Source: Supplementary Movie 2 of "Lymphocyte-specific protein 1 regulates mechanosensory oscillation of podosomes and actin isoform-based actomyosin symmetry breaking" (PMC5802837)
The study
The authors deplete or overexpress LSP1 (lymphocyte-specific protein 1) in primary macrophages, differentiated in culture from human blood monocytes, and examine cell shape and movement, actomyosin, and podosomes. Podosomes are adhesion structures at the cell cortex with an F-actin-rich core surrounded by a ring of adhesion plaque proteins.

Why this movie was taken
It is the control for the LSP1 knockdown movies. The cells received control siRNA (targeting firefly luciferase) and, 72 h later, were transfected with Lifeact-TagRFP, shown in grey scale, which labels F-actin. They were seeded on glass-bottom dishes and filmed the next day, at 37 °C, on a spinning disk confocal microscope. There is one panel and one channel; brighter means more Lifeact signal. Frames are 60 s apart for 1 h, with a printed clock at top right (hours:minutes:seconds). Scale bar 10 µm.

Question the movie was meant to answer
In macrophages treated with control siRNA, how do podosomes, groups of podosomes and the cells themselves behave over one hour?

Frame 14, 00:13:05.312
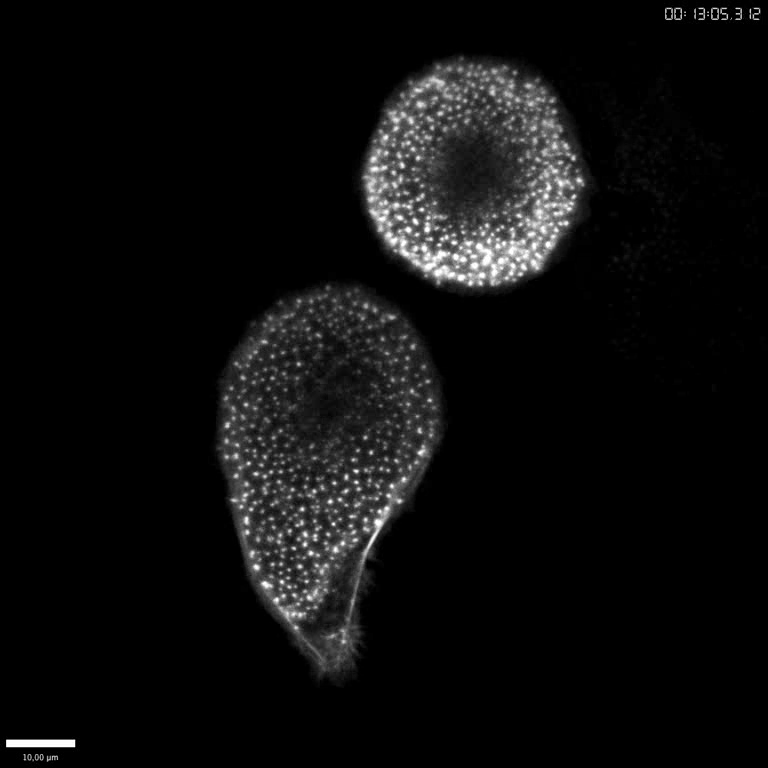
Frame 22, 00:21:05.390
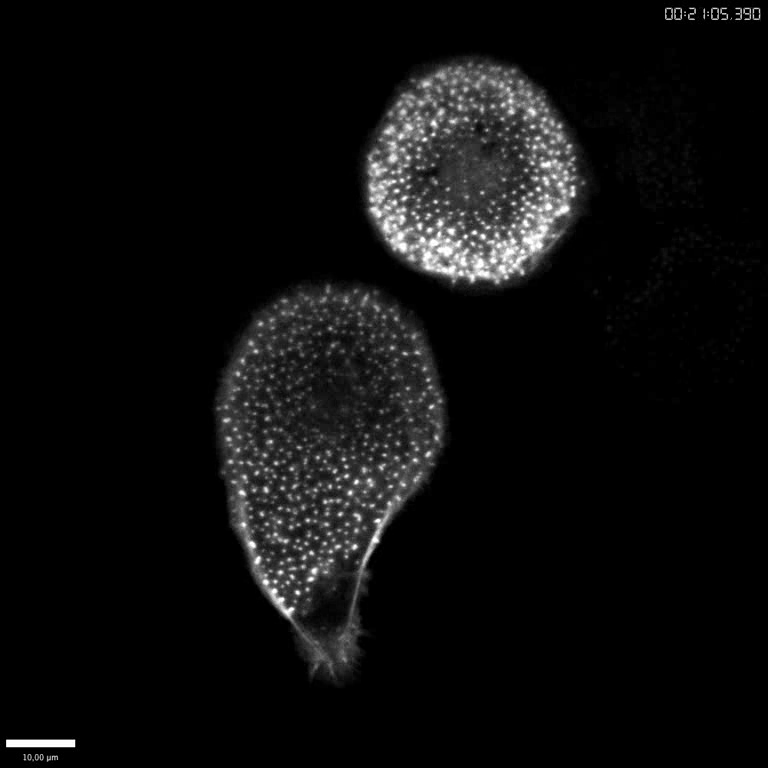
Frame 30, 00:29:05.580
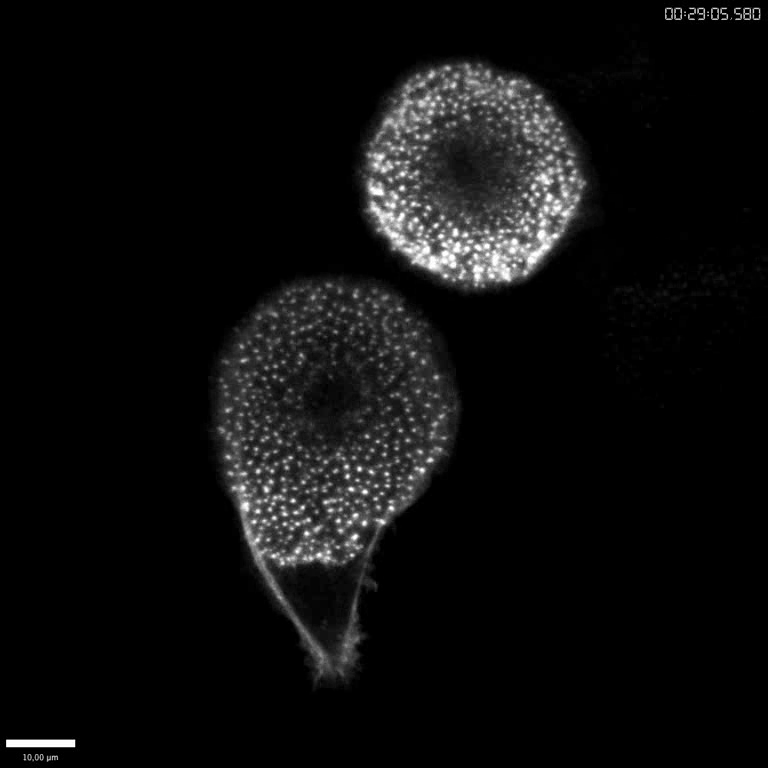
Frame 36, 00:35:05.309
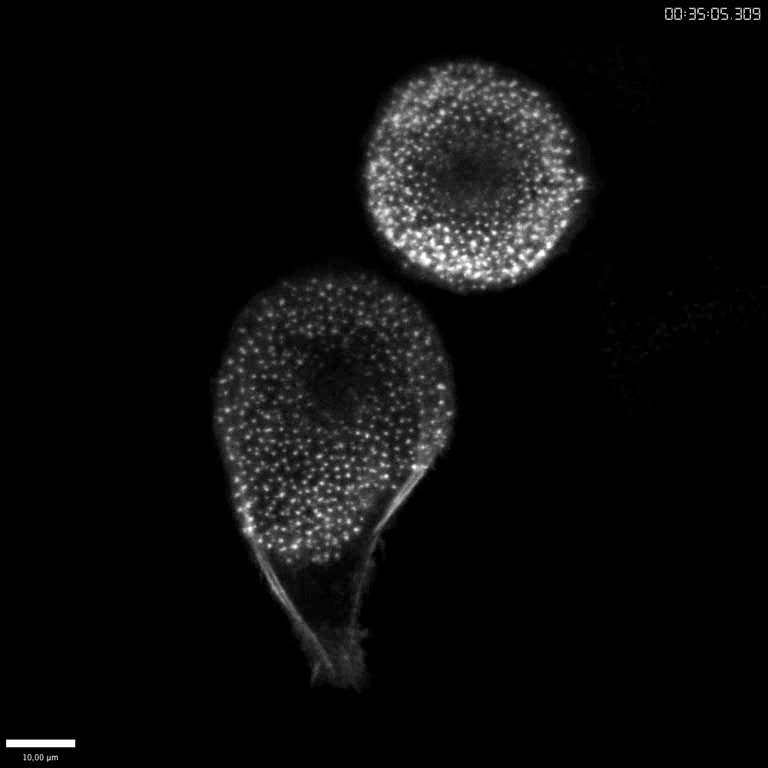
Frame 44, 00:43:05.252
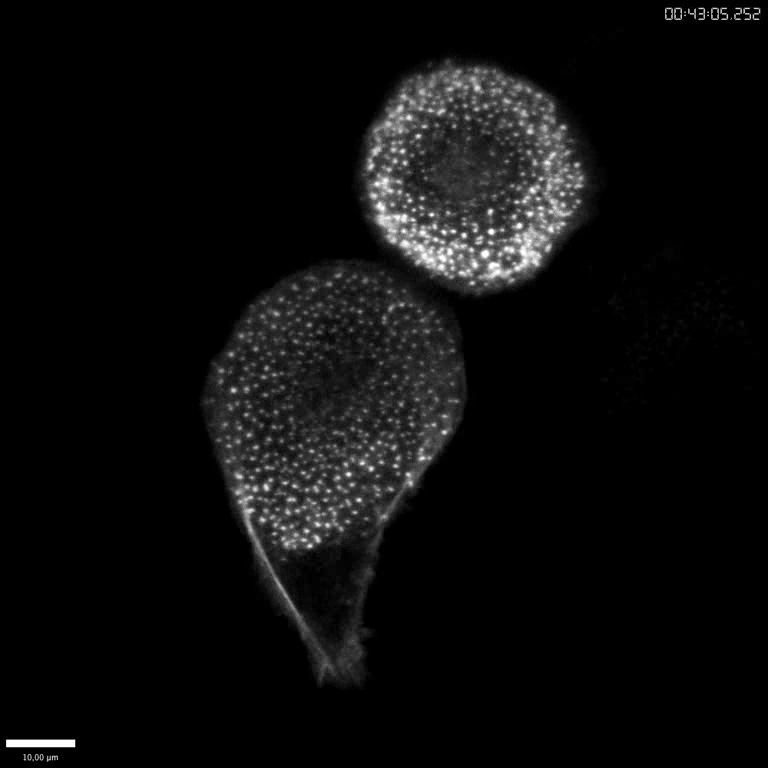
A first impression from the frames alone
Repeated cable brightening and podosome clearing on one flank, with the active site moving from tail toward body. Frames show bright cable episodes at about 10-13, 20-22, 33-38, 44, and 50-54 min, several with a core-free strip or pocket beside them and refilling in between. The brightest stretch sits at the tail base early and near the body later. The order is not fixed: a pocket is visible at 49 min before the cable sharpens, and cores return at about 54 min while it is still bright. Inference: this could be an excitable or oscillating local contractility exchanging actin between podosome and cable networks, relevant because LSP1 influences local actomyosin. It could also be irregular fluctuation.

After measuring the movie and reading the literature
Macrophage edge cable brightens as edge pulls in
On one side of a single macrophage, an edge actin cable brightened in about eight bursts, five of which (including all four strong ones) came with that stretch of edge moving inward; no rhythm was detected, and podosome clearing beside the cable was only weakly tied to the bursts.

This rests on one flank of one macrophage. There is no myosin label, no cutting experiment and no second control movie, so cause and contraction are untested.

The elongated cell sits on a tapering tail, and its right side is a concave edge lined by an actin cable. The first reader saw the cable brighten repeatedly, with podosomes cleared beside it and the active site moving toward the body, and suggested an oscillating system swapping actin with podosomes.

The bursts are real. A filter that scores lines but not rows of podosomes gives eight peaks, four of them strong (frames 13, 22, 34-38, 52), visible by eye and not matched at zero lag by focus or brightness, although focus rises one frame later. The brightest site moves about 9 µm toward the body and partly back, along the same slow trend as the retreating podosome field.

The reader did not mention the edge. Cable strength goes with inward edge position (r = -0.45), whichever episode is left out (-0.40 to -0.56). Counted by event, the edge moved in more than usual in five of eight bursts, including all four strong ones; frame 61 is borderline, 28 and 45 fail, and frame 22 moved only 0.4 µm. On the left flank it is three of five, one only just, and one burst went the opposite way. The simplest reading is irregular bulging and retraction, with edge actin gathering into a bundle as the edge comes in; that it contracts is inferred.

The podosome link is weaker than described. Pockets exist, but the big tail gap mostly opens once and stays open. Core signal dips one frame before the cable in a strip that moves with it; in fixed strips with the cable masked the relation is mostly at chance, absent in the first half hour, and similar on the opposite flank. Actin transfer is not supported.

Nor is a rhythm. Regularity is no better than slow random fluctuation, though the test would find a true 8 ± 1 min rhythm only 62% of the time.

The two LSP1-depleted Lifeact cells show weaker edge lines, but with one cell each this says nothing about LSP1. Fig. 2a shows this same cell with its cables and emptied tail, not the bursts; Supplementary Data 1 lists cluster, podosome and cell values. Concave-edge cables, contraction pulses and rear dissolution are known. What is left is a modest new case: repeated cable bursts with local retraction beside a podosome field.

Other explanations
1. Excitable or oscillating contractility with a characteristic time. FOR: 7-9 min spacing if all 8 peaks are counted, and recurrent Rho-myosin pulses are known in U2OS cells (PMC7710677). AGAINST: only 4-6 peaks survive smoothing, and regularity does not beat the null; power 62%. Irregular excitability without a fixed period is compatible with the best explanation and untested. About 20%.

2. Actin exchanged between podosome cores and cable. FOR: core dip one frame before the cable in the cable-following strip. AGAINST: weak in fixed masked strips, absent in the first half, similar on the opposite flank. About 5%.

3. Optical: a thicker or folded edge entering the focal plane on retraction. FOR: one confocal plane; focus index +0.37 one frame later. AGAINST: zero-lag focus r 0.15, and separate filaments are resolved within the cable. About 15% as main cause; may add to brightness.

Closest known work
Nearest: PMC10482382 (passages read). Same: contractile actin cables assemble at concave edges. Differs: epithelial cells, not described as repeated bursts in what I read, no podosomes.

PMC7710677 (passages read). Same: recurrent local Rho-myosin contraction pulses over minutes. Differs: U2OS, no edge cable or podosomes.

PMC5802837 (source, read in passages). Same: rear podosome dissolution, myosin-dependent podosome oscillation. Differs: no edge cable dynamics.

PMC5062568 (passages read) and PMC10202956 (passages read). Same: actomyosin-coupled podosome waves, rear dissolution of clusters. Differs: dendritic cells, within clusters.

PMC4714978 (abstract only): arcs fuse into contractile bundles.

Left as new: repeated brightening of a concave-edge cable with local inward edge movement beside a podosome field, in one macrophage.

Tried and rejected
- Fixed period: spectrum, autocorrelation and interval regularity all at chance; power 62%.
- Focus, bleaching, whole-field brightness: no zero-lag match; focus 0.37 one frame later.
- Strict cable-core anticorrelation: depends on a moving strip.
- First fixed strip: cable entered it; repeated with the cable masked.
- First core count: strip overlapped the cable.
- Every burst preceded by retraction: 5 of 8 right, 3 of 5 left.
- Site shift driven by podosome front: trend only.
- LSP1 dependence: one cell per condition, not testable.

